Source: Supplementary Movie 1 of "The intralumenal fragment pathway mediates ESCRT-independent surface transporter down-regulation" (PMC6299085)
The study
The authors use live Saccharomyces cerevisiae to ask how transporter proteins from the cell surface reach the vacuole (the yeast lysosome) and are degraded, and whether ESCRT proteins are needed.

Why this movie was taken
It follows one living wild-type cell treated with 2-deoxyglucose, a toxic glucose analogue (0.2 mM in the methods; exposure before this recording not stated). Three panels show the same cell: left, Hxt3-GFP, a tagged hexose transporter; middle, FM4-64, a dye labelling vacuole membranes; right, the merge, apparently GFP green, FM4-64 red and overlap yellow. The single-channel panels are in inverted grey, so darker means more signal. Images are single optical sections about 1 µm into the sample (HILO microscopy). Time-lapses were recorded for up to 5 min at 30 °C. No clock or scale bar is visible in the frames supplied, and the frame interval is not stated; many frames are repeats.

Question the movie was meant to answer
Where is Hxt3-GFP relative to the vacuole membranes, and do its distribution and the vacuoles change during the recording?

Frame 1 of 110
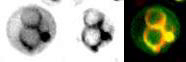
Hxt3 is a hexose transporter that normally sits in the plasma membrane of budding yeast and lets glucose in by facilitated diffusion. In other work, 2-deoxyglucose promotes Hxt3 endocytosis (PMC7386655), and the cell carries the transporter through endosomes to the vacuole. In the classical route, ESCRTs sort ubiquitinated cargo into vesicles inside the endosome, so that endosome–vacuole fusion delivers it straight to the lumenal hydrolases. Cargo that is not sorted this way would instead arrive on the vacuole's limiting membrane. In other work on yeast, docked vacuoles can fuse at a ring around their contact and release the apposed membranes into the lumen as a fragment for degradation (PMC9584418). This movie can show which membranes carry Hxt3 and whether they are remodelled.

Here, much of the transporter has already left the surface: Hxt3-GFP leaves only a faint edge at the cell periphery, much weaker than the signal inside. Two rounded vacuoles press together, and Hxt3-GFP overlaps FM4-64 at their contact and along part of the lower vacuole's rim, so some apparently occupies vacuole membrane. The intensely double-labelled body beside them is probably a clustered endosomal compartment, though a small folded vacuole is possible. Both lumens contain diffuse GFP but little FM4-64, consistent with earlier delivery, since GFP resists vacuolar proteases; out-of-focus signal may contribute. The vacuoles are apposed, and one frame cannot show whether they will fuse.

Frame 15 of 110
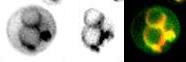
The two large vacuoles stay docked without fusing: a boundary carrying Hxt3-GFP and FM4-64 still separates their lumens. FM4-64 at the contact varies between frames, with no lasting loss of the boundary, so no membrane has visibly been cut into the lumen. Lumenal GFP also shows no clear rise, so any delivery over this interval is too small to detect.

The membranes around the vacuoles are more mobile. At the lower vacuole's far end, an FM4-64-labelled body changes shape repeatedly, and Hxt3-GFP stays enriched there. It is probably a small endosome or vacuole lobe moving against the vacuole, or through the optical section, so some of the rim signal noted earlier may belong to an attached compartment. In the bright lateral body, Hxt3-GFP remains compact while FM4-64 becomes irregular and weaker on the side away from the vacuole. That uneven labelling favours several clustered compartments over one uniform organelle, although movement between channel exposures could contribute.

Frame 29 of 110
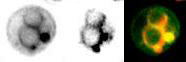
The vacuoles remain docked and unfused: a boundary carrying Hxt3-GFP and FM4-64 still separates them, with no membrane fragment visible in either lumen. The boundary's Hxt3-GFP stands out slightly more, at about 1.9 times the lumenal signal against 1.7 before, mainly because the lumens dim; no new delivery is detectable.

The clearest change is at the lower vacuole's far end, where Hxt3-GFP contracts early from a band along the rim to a small spot while the FM4-64 body stays large and intense. Transporter-rich membrane has probably separated from, or rotated around, neighbouring membrane containing less transporter. Movement out of the optical section could look the same, so this loss is not evidence of degradation. The vacuoles themselves do move: the upper one shifts slightly toward the lateral body's side, and its FM4-64 rim fades by about a third while the lower vacuole's rim does not. It has probably tilted or rolled in the section, since dye bleaching should dim both.

In the lateral body, FM4-64 changes from branched to more compact, while Hxt3-GFP stays concentrated. Its earlier irregularity is therefore weaker evidence for a cluster, although a separate outer FM4-64 spot still suggests several compartments. A faintly outlined, rounded region between this body and the upper vacuole may be another vacuole lobe, partly in focus.

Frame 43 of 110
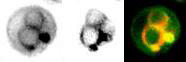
The two large vacuoles remain docked and unfused. Hxt3-GFP and FM4-64 still mark the boundary between them despite fluctuating FM4-64, no membrane fragment enters either lumen, and lumenal GFP does not clearly rise.

The attached compartments keep rearranging. At the lower vacuole's far end, the FM4-64 body shifts along the rim, away from the lateral body, and the bridge between them thins to a narrow junction. Hxt3-GFP there grows from a small spot to a larger one, then spreads into a band along the rim. This recovery supports movement or rotation through the optical section, rather than degradation, as the cause of the earlier contraction, and weakens the case for lasting separation of transporter-rich membrane.

Beside the lateral body, the outer FM4-64 spot now resolves as a small ring with a paler centre. It is probably a membrane-bound endosome or small vacuole, which strengthens the case for several clustered compartments. Hxt3-GFP remains concentrated in the main lateral body, with no visible discharge into the neighbouring vacuole.

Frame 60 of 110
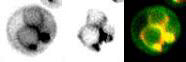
The two large vacuoles stay docked and unfused, with no lasting gain of Hxt3-GFP at their contact. The band there looks heavier and joins the bright lateral body more continuously, but the lumens brighten by about a fifth as well, and relative to them the contact stays at about 1.8–1.9 times throughout. Transporter-bearing membrane is therefore probably shifting along the contact or through focus rather than gathering there. FM4-64 shows no sustained rise and only briefly turns spotty. Neither lumen contains a visible membrane fragment.

The lower vacuole broadens away from the lateral body, and its thick FM4-64 crescent thins into a fainter rim with a small outward point. Its membrane has probably deformed or rotated through the optical section. At its far end, the Hxt3-GFP band contracts again to a compact spot while the FM4-64 body becomes wedge-shaped and slides back toward the lateral body, although the FM4-64 link between them is lost from view. This reversal further supports a mobile attached compartment rather than progressive transporter loss.

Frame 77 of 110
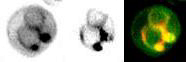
The two large vacuoles stay docked and unfused, and Hxt3-GFP at their contact weakens at the end of the interval. A clear band persists through most of it, then thins to a patchy line brightest near the lateral body, falling from about 1.8 to 1.55 times the lumenal signal. The drop is modest and late, and smaller swings occur earlier, so it is best read as membrane shifting along the contact or through focus. Neither lumen gains a visible membrane fragment or a clear rise in GFP, so the weaker band is not evidence of internalisation.

The lower vacuole's outward point rounds off, and an FM4-64 crescent re-forms on that side, becoming most intense at the end. Hxt3-GFP does not rise to match, so this is probably transporter-poor membrane, folded or turned edge-on, rather than new cargo. The far-end FM4-64 body enlarges early and regains a narrow apparent junction with the lateral body, while its Hxt3-GFP stays compact. A curved FM4-64 outline beyond the lateral body, clearest late in the interval, strengthens the case for another vacuole lobe there.

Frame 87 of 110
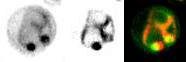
The two docked vacuoles now appear to fuse, within a single recorded step at the end of the interval. Just before it they are still separate, and Hxt3-GFP at their contact has recovered to a strong, continuous band. Then the notch between them straightens, even GFP runs past the outer half of the contact, and boundary Hxt3-GFP shrinks to a stub still joined to membrane near the lateral body. An opening has probably formed along the contact's outer side, leaving boundary membrane hinged at the other. In related work, a flap attached at one end and severed at the other appears after partial fusion, just before a fragment forms (PMC9584418). No free fragment is visible yet.

FM4-64 still traces a faint arch across the contact, but the two labels probably show different moments. The far-end body's FM4-64 remains at its previous position, whereas its Hxt3-GFP has jumped about 8% of the cell's width away from the lateral body. FM4-64 was therefore probably exposed first, with the boundary opening and the attached body swinging away before the GFP exposure; a tilt cannot be excluded.

The suspected third vacuole lobe is now clearly outlined by FM4-64 around a pale lumen, and stays separate. The lateral body's Hxt3-GFP splits briefly, then becomes a slightly smaller mass with a paler spot, consistent with rearranging compartments rather than demonstrated degradation.

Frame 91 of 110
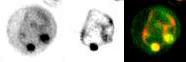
The two large vacuoles have now fused. The FM4-64 arch is gone from the outer half of their contact, matching what Hxt3-GFP already showed, the outer membrane runs as one nearly straight wall, and diffuse GFP fills the joined lumen. The far-end body's two labels coincide again at the displaced position, so its jump was real movement accompanying the opening, and a focus shift is less likely.

The old boundary has not vanished entirely. A faint tongue carrying some FM4-64 and Hxt3-GFP projects into the shared lumen from where the third lobe adjoins it. This is probably leftover contact membrane exposed by an opening on the outer side; it still seems attached. A second trace appears opposite it: a small ring-like Hxt3-GFP spot just inside the outer wall, a little below where the contact's outer edge had been. It could be a piece of boundary membrane released or pulled back there, but FM4-64 does not yet separate it from the wall.

The third lobe remains separate, although its membrane facing the upper vacuole is fainter and has shifted as the larger vacuole changes shape. In the lateral body, Hxt3-GFP is compact again, while FM4-64 forms a small ring.

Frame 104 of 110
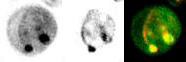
The joined vacuole rounds up after fusion: its outer wall bows from nearly straight into one smooth curve, and no notch returns. As the wall relaxes, membrane crosses the shared lumen for a time. An arch carrying both Hxt3-GFP and FM4-64 first spans the joined region around a paler area, then only a slanting FM4-64 line remains, and by the end no complete line is seen. With the outline still smooth, this is more likely boundary membrane sweeping through the optical section than two vacuoles separating again, though membrane above or below the section could contribute.

The spot just inside the outer wall now looks like a candidate internal fragment. Hxt3-GFP persists there, FM4-64 forms a small loop at the same place, and a double-labelled patch then stands slightly inside the wall. This is probably contact membrane left in the lumen by fusion. It hardly moves, however, so it may still be tethered, or be a fold of the wall.

Near the lateral body, the membrane tongue shortens to a small double-labelled spot as FM4-64 there intensifies, so some boundary membrane may have drawn back rather than been released. The third lobe's outline fades by the end, which could reflect defocus. Late in the interval, the far-end body slides along the rim toward the outer FM4-64 crescent and keeps its Hxt3-GFP.

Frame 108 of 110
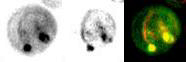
The joined vacuole keeps its rounded form: its outer wall stays one smooth curve with no notch, and no complete FM4-64 boundary re-forms across it. This supports a lasting shared lumen, though one optical section cannot exclude a connection or boundary above or below.

The candidate fragment persists just inside the outer wall, where its FM4-64 patch becomes a short streak pointing inward and weak Hxt3-GFP stays at the same place. It is probably contact membrane left by fusion, but it has not drifted away from the wall, so a tethered piece or a wall fold is still possible. Its Hxt3-GFP does not clearly fade, so the movie does not show its degradation.

Near the lateral body, the double-labelled remnant remains attached and projects into the lumen. The third lobe's outer FM4-64 rim is clearer again, supporting defocus for its earlier fading. Its inner boundary is too faint to show whether it is still separate, so it too may have joined the large vacuole. The far-end body keeps its Hxt3-GFP and shifts only slightly along the rim, with no clear change in its distance from the FM4-64 crescent.

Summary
Yeast take Hxt3 from the plasma membrane by endocytosis and send it to the vacuole. It can enter the lumen inside endosomal vesicles, or reach the vacuole membrane and, in other work, be released into the lumen as a fragment when docked vacuoles fuse (PMC9584418). Times are frame numbers because the interval is unknown; the 110 frames hold only 32 distinct images.

At frame 1, Hxt3-GFP was already mostly internal: diffuse in two docked vacuoles, present at their contact, and concentrated in attached bodies, probably endosomes. The vacuoles stayed docked until at least frame 84. Contact Hxt3-GFP fluctuated without lasting gain (about 1.6–1.95 times the lumenal signal; low at 77, strong again at 84), while the far-end body shifted and varied in transporter signal. At frame 87 the boundary opened, almost certainly by fusion and probably between the FM4-64 and GFP exposures; by 91 both labels showed one lumen, with a tongue of boundary membrane still attached. The joined vacuole rounded up (91–108) while membrane crossed its lumen for a time (94–101). An Hxt3-GFP spot inside the outer wall appeared at 91, became distinct in FM4-64 from 97, and persisted to 108. Another remnant stayed attached near the lateral body. Hxt3-GFP degradation was not seen.

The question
The movie answers partly. Location is fairly clear: Hxt3-GFP overlaps FM4-64 at the vacuole contact (frames 1, 29, 60, 84), fills the lumens diffusely, and is most concentrated in attached bodies. The vacuoles do change: frames 84, 87, 91 and 108 show two docked lumens becoming one. Contact Hxt3-GFP is lost from the boundary at 87, leaving a tongue at 91 and a weak double-labelled spot inside the wall to 108. Release of transporter-bearing membrane as an intralumenal fragment is likely but not proven, because the spot barely moves and one optical section cannot separate a free fragment from a tethered piece or fold. One wild-type cell cannot test ESCRT dependence, and without an untreated cell the effect of 2-deoxyglucose is unknown.

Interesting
First, the contact seems to open from its outer side, leaving membrane hinged near the lateral body. Related work reports such one-sided flaps just before a fragment forms (PMC9584418); here a remnant stays attached to the end, so some boundary membrane may escape internalisation. Confidence is moderate; fast volumetric imaging of many fusions would test it.

Second, vacuole membrane appears uneven: at frame 77 the outer crescent has FM4-64 comparable with the contact, but roughly half the Hxt3-GFP excess over the lumen. The transporter may be sorted into, or retained at, the contact. Confidence is low to moderate, because nearby bodies brighten the contact; comparison with Fet5, usually excluded from boundaries, and Fth1, usually enriched (PMC9584418), plus photobleaching recovery, would help.

Third, the two Hxt3-rich bodies stay bright and compact through the fusion of their neighbours, and the far-end one jumps aside at frame 87 without discharging. Cargo delivery may be limited at endosome–vacuole fusion, separately from vacuole–vacuole fusion. Confidence is low, since their identity is unknown; endosomal and vacuolar markers, with longer imaging, would show whether they empty.

